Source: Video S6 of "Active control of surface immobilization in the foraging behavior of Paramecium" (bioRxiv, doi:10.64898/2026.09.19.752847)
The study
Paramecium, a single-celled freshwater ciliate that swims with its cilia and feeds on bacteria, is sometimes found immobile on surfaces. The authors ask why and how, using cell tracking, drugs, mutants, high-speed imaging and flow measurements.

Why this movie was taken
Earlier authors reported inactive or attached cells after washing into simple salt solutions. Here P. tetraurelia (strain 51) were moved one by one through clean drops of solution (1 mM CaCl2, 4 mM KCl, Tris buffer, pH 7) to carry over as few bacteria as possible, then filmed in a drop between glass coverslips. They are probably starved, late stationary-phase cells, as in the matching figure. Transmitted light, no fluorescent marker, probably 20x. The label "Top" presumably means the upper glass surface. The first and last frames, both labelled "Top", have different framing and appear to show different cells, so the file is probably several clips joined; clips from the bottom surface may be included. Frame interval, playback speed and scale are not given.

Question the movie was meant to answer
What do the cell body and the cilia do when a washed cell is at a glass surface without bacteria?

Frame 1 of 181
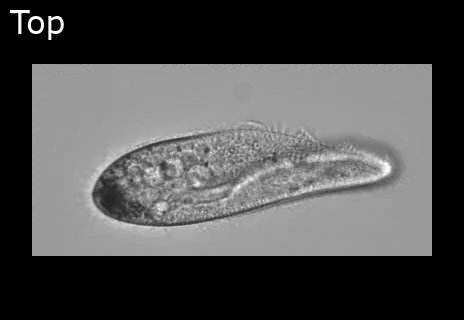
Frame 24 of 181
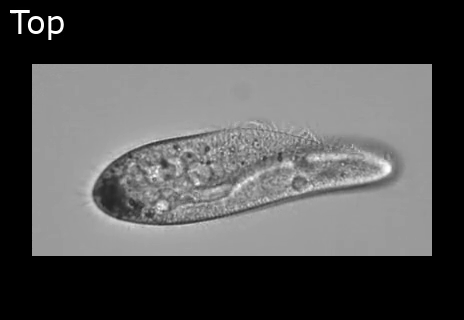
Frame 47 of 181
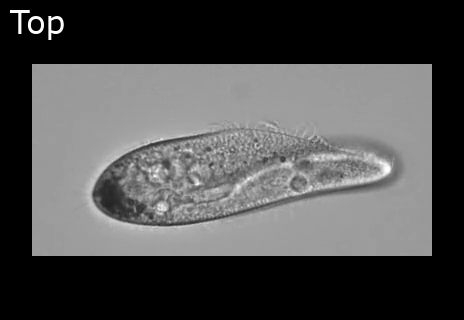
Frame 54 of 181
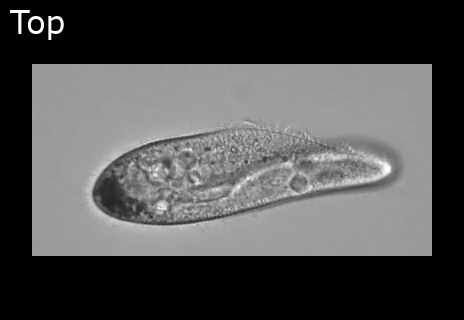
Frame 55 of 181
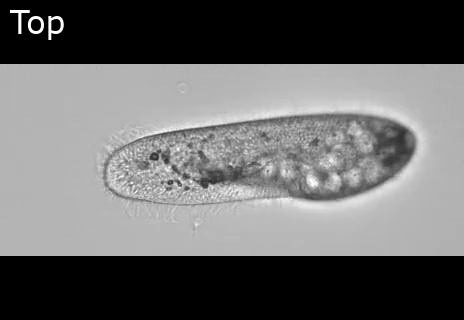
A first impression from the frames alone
The groove has opposite handedness in the image on the two glass surfaces, as if every cell turns the same face to the glass. Seen: with the anterior turned up, the groove opens on the left in the three 'Top' cells (clearest in the first and fourth, less certain in the second) and on the right in the 'Bottom' cell. Known: Paramecium is chiral, with the mouth on the ventral face. Inference: viewed from one fixed direction, a cell showing the same face to the upper and the lower glass gives mirror-image views, so this pattern is what a consistent contact face would produce. That would point to orientation-specific attachment, perhaps with the mouth toward or away from the glass, rather than random settling. The notes do not discuss this. Only four cells are shown, so chance or image flipping remains possible.

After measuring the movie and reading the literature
Washed Paramecium rest on one flank
Washed Paramecium resting on clean glass put the same flank against it whether the glass is above or below, so the feeding groove appears on opposite sides in the two views; the authors already report this posture for 21 cells.

What could not be settled comes first. I could not verify independently which flank touches the glass, and I could not test why. In Video S2, filmed in bacterial medium, two of nine scored cells appear to break the rule. The claim is therefore limited to washed cells on clean glass.

Paramecium has a handed body: a groove leads along its ventral side to the mouth. If a parked cell always puts the same flank on the glass, a microscope looking from below should see the groove on opposite sides for cells on the lower and upper glass. The first reader proposed this from four cells.

The pattern is in the pixels. The movie is four spliced clips of different cells. With the anterior up, the groove lies left in 3/3 Top cells and right in the one Bottom cell. The beating oral field, measured as a lateral offset from the body axis, gives -0.064, -0.030 and -0.057 body lengths for Top and +0.054 for Bottom; moving the end points at random kept every 95% range on its own side. Four cells could still split this way by chance.

Figure S1 is the stronger evidence: of 21 washed cells viewed from below, I scored 8/8 Bottom as right and 12/12 scorable Top as left. It was scored by eye, not blind, and it may share cells with this movie.

Adverse observations are these. In S2, all three scored Top cells are left and four Bottom cells are right, but two cells feeding at a bacterial clump look left; the clump may be their contact surface. Other S2 cells could not be scored. Video S8 shows three bottom cells with the groove left, whereas Figures 5A and S2 show them right: the video is a mirror image, as is S9. This does not explain the split in S6, whose first and third clips match Figure 3B unmirrored, but the name 'right flank' depends on which orientation is true. Glued cells look mixed, under different conditions.

The paper already gives the explanation. It states that cells lie on the right flank, groove at the side, and that this is typical on bottom or top. Figure 4's focus series supports it, and the simulation uses the same posture. The fixed contact face is thus supported for washed cells, but it is a flank, not the mouth side or its opposite.

Other papers, read in part, describe contact-immobilized or sliding Paramecium without naming a flank. The posture is published in the source; why that flank is used, and whether food relaxes the rule, remain untested.

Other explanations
1. Chance: 2/16 for this movie alone, about 2e-6 for a perfect split in Fig. S1 if its cells were unselected, which I cannot check. Probability 0.02.
2. Image flipping between Top and Bottom clips: Fig. S1 is stated to be viewed from below for both surfaces, and clips 1 and 3 match Fig. 3B without mirroring. But Videos S8 and S9 are mirrored relative to Figs 5 and S2, so flips do occur in this data set. Probability that a flip makes the S6 split: 0.04.
3. Strong preference and not a fixed rule: favoured in bacterized medium by the 2 of 9 apparent exceptions in S2. Those cells sit on a bacterial clump, which may be their contact surface instead of the glass (inference).
4. Passive shape effect: a curved body may rest stably on one side. Compatible with everything seen; not excluded as the cause of the fixed flank.
5. Mouth turned toward or away from the glass (the first reader's suggestion): against it, the groove is lateral in 4/4 clips and the contact face is a flank in the z-stack.

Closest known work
Nearest is the source preprint 10.64898/2026.09.19.752847 (passages opened): same finding, larger sample, z-stack; nothing about the posture is left as new. Nearest other paper: PMC8208649 (passages opened), a review of thigmotaxis: a cell rests against a fibre, contact cilia are immobilized and oral cilia beat strongly; no flank is named in the passages read. PMC6284593 (passages opened): P. caudatum sliding on glass, attributed to shape and stalled contact cilia; no left/right flank in the passages read. PMC10206458 (passages opened): P. tetraurelia meeting pillars; contact angle, no flank in the passages read. Other searches gave nothing close in titles and openings.

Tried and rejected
Against my reading: (a) two Bottom cells in S2 (frames 465-513) appear to have the groove on the left; my first report counted only the six clear S2 cells, a selective count now corrected. (b) Video S8 shows 3/3 bottom cells with the groove on the left; set aside because it is mirrored relative to Figs 5A and S2A,B, judged by eye from debris, tilt and flow lines, since figures could not be loaded for a numerical match. I cannot say which version is the true one. (c) The automatic cell outline failed on clip 1 and was loose on clips 2 and 4; replaced by hand landmarks with jitter. (d) A motion map of the S2 clump cells did not isolate the groove, because vacuoles, clump and body all move. (e) S5 is too low in magnification, and S9 could not be scored.

